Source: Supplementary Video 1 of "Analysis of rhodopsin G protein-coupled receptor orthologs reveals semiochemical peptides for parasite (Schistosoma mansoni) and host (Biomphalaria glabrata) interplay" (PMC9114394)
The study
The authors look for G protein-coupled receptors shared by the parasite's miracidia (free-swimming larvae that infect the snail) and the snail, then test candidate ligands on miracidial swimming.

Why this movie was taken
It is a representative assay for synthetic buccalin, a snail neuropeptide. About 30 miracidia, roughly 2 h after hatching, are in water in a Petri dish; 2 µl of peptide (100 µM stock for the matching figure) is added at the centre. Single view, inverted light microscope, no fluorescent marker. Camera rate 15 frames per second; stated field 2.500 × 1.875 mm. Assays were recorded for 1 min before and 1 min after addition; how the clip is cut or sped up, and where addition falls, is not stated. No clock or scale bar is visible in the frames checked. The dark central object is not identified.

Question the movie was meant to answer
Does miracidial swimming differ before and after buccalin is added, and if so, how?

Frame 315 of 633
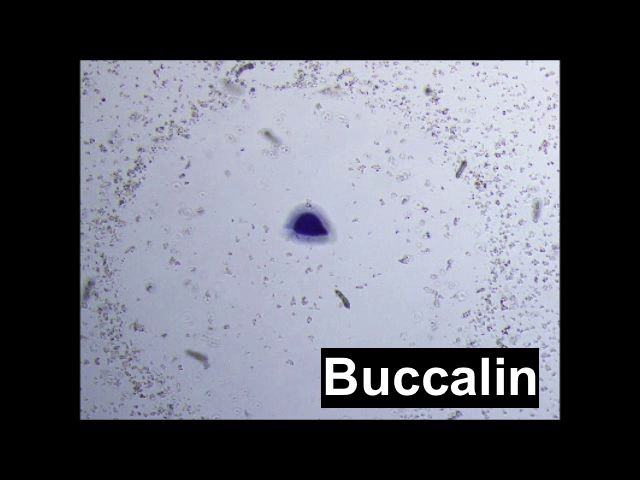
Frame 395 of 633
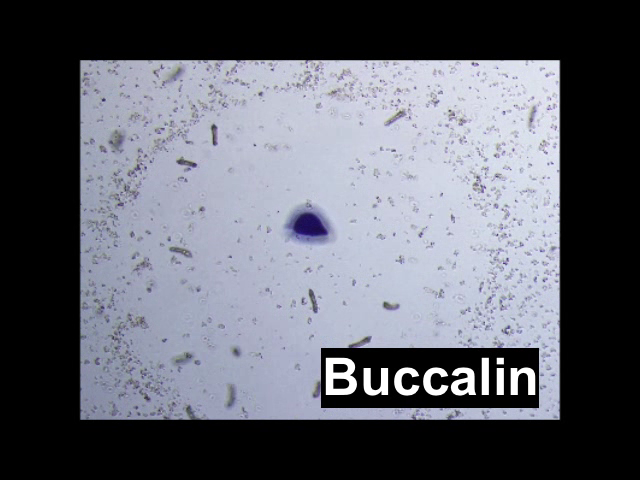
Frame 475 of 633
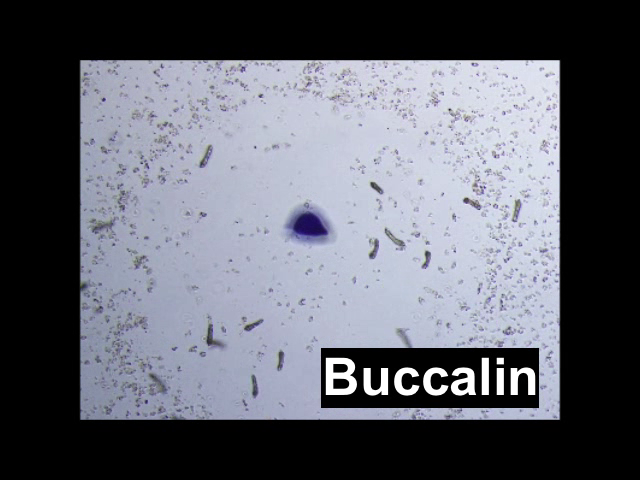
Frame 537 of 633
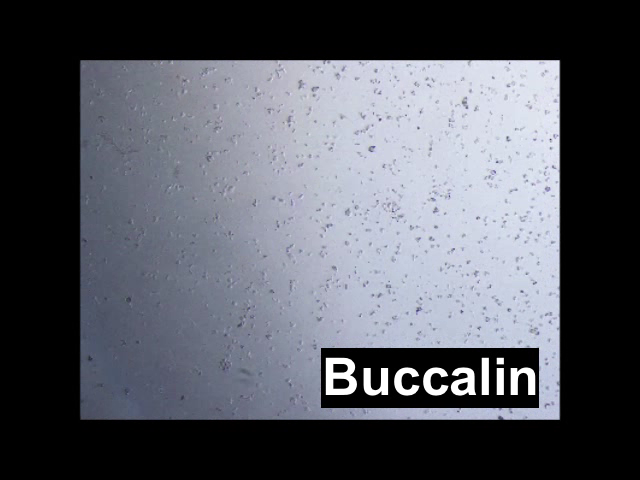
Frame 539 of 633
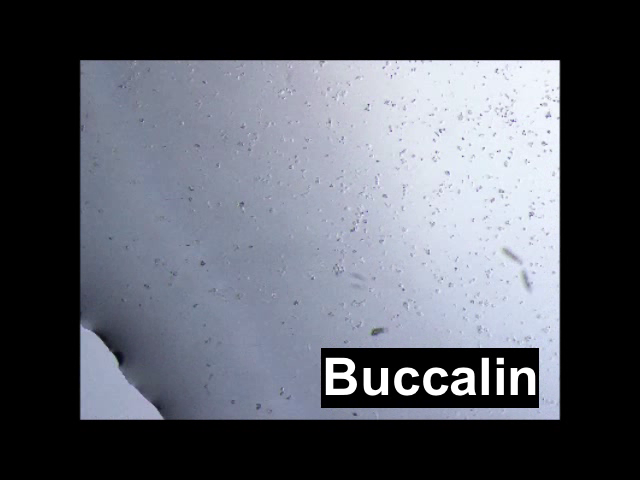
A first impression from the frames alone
The crowd is denser than the measured slowing and turning should produce. Seen: about one larva per view before delivery and about 9-15 afterwards, roughly tenfold. Net steps fell only from a median of 0.57 to 0.21 mm per two frames, about 2.7-fold. Established theory: if larvae respond only to the local concentration, steady density scales with 1/speed, and undirected extra turning alone gives no lasting enrichment. Net step also understates true path speed in twisting animals, so the real slowing may be under 2.7-fold. Inference: larvae may also turn back when they leave the peptide patch, which needs comparison of concentration over time (adaptation or memory), or they may settle toward the floor, or most may be slower than the two tracked. My notes said slowing and turning would suffice; this arithmetic questions that. Caveats: two post-delivery tracks, one dish, and possibly not a steady state.

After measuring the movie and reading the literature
Larvae crowd peptide patch more than slowing predicts
After the snail peptide buccalin is added to one dish, parasite larvae become about eleven times denser around it although they slow at most about threefold, so something besides slowing holds them; turning back, a response already known in these larvae, is likely but was not demonstrated here.

What was tested and did not come out for the claim comes first. Turn-back needs outward-bound larvae to reverse more often than inward-bound ones. In the few tracks that can be followed without doubt, sharp turns were 6 of 11 outward and 3 of 9 inward, which cannot separate them, and the crowded part gave no usable tracks. Memory is therefore not shown.

The crowd is real in this one dish. Miracidia cross the view almost straight before buccalin, about one at a time. Afterwards they turn more and build up to twelve per view, an 11-fold rise (8-20); all 47 late frames exceed every earlier frame. Outer water holds about one larva per view near the end. The earlier baseline was uneven, reaching 2.4 just before delivery, which cuts the rise to about fivefold.

How much they slow is uncertain. In the crowd, neighbour distances are as short as steps, so links between wrong individuals produce short steps by themselves. Comparison with simulated views suggests 1.3-1.9-fold. Isolated early tracks give 2.9-fold in net step, which agrees with the first reader. The authors' velocity plot gives about 1.1-fold. None reaches fivefold.

If larvae only adjusted speed and random turning to local peptide, a uniform population could not become denser than the speed ratio; simulations gave 1.2-2.7-fold. Adding a turn at patch exit gave six- to sevenfold, with values chosen and not fitted. Something beyond memoryless slowing is thus supported. A ring of larvae 1.2-1.5 mm out in frames 331-395, kept under a strict filter, fits turning at an edge, but it weakens later. A lasting search state, or uneven starting positions, could contribute.

Two of three other movies show the same mismatch: FMRFamide, 14.8-fold, and serotonin, 5.4-fold, each with about twofold shorter steps. Sulfakinin, with a similar jet, has no sustained crowd. There is one dish per compound and no water movie.

It is not new. The source abstract names turn-back responses, and Fig. 3 shows looping tracks and longer stays. The nearest other paper reports aggregation in snail-conditioned water with a 22% fall in velocity, and another cites decades of turn-back work. What remains is the arithmetic comparing crowding with slowing, a consistency argument for a known behaviour.

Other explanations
1. Local slowing and undirected turning alone, no memory (15%). For: slowing is real, and 26 isolated triplets give 2.9-fold. Against: the ceiling from a uniform start is the speed ratio, below the 8-20-fold rise and below even the 5-fold rise from the last baseline frames.
2. A low, uneven start, or larvae already arriving (contributes; 12% as main cause). For: baseline climbs 0.56, 1.07, 2.4. Against: outer views late hold about 1.1 larvae each; FMRFamide starts from 0.32 and rises 14.8-fold.
3. Jet, light or cleared debris (about 4%). For: no water movie to test it. Against: sulfakinin has jet and cleared disc without a crowd; authors report no change with water.
4. Movement into the focal plane (about 2%). Against: blurred larvae are still detected, and both earlier focal settings show few.
5. Settling on the floor (about 2%). For: small near-zero excess steps late. Against: larvae keep changing place.

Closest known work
Nearest: PMC9589101 (opened): snail-conditioned water causes aggregation with only a 22% fall in velocity, 83% more angular variation and 104% longer presence. Same assay type and same mismatch of crowding with slowing; ligand differs and the mismatch is not argued from theory in the passages read.
PMC6358113 (opened): snail peptide P12 and a snail-water fraction; density rises in the zone, velocity falls, turning rises. It cites MacInnis 1965, Roberts 1979 and Haberl/Kalbe/Haas for direction change and turn-back, and over 60% accumulation in a spot of conditioned water.
PMC9114394 (source, opened): states turn-back, localisation and unchanged velocity for buccalin.
PMC13026224 (opened): larval peptides reduce speed and raise turning.
PMC7369018 (opened by keyword, no passage matched). PMC7960630, PMC7910604: openings in search results only.
The original turn-back papers were not opened; known through citation.
Left as new: only the arithmetic comparing density rise with slowing for buccalin, in one dish.

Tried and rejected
Late speed from neighbour links alone: ambiguous at that density. Pair-excess mean step: good for fast or straight larvae, fails for slow twisting ones; first run crashed. On real data it gave 1.08 mm before and 0.48 mm late, about 2.3-fold, with no usable value in between; not relied on. Isolated triplets for outward versus inward turning: 6 of 11 against 3 of 9, unresolved; FMRFamide 2 of 10 outward and none inward; serotonin 11 of 22 outward and 2 of 3 inward. Stage registration to find the water edge: a fixed pattern gave false zero shifts.

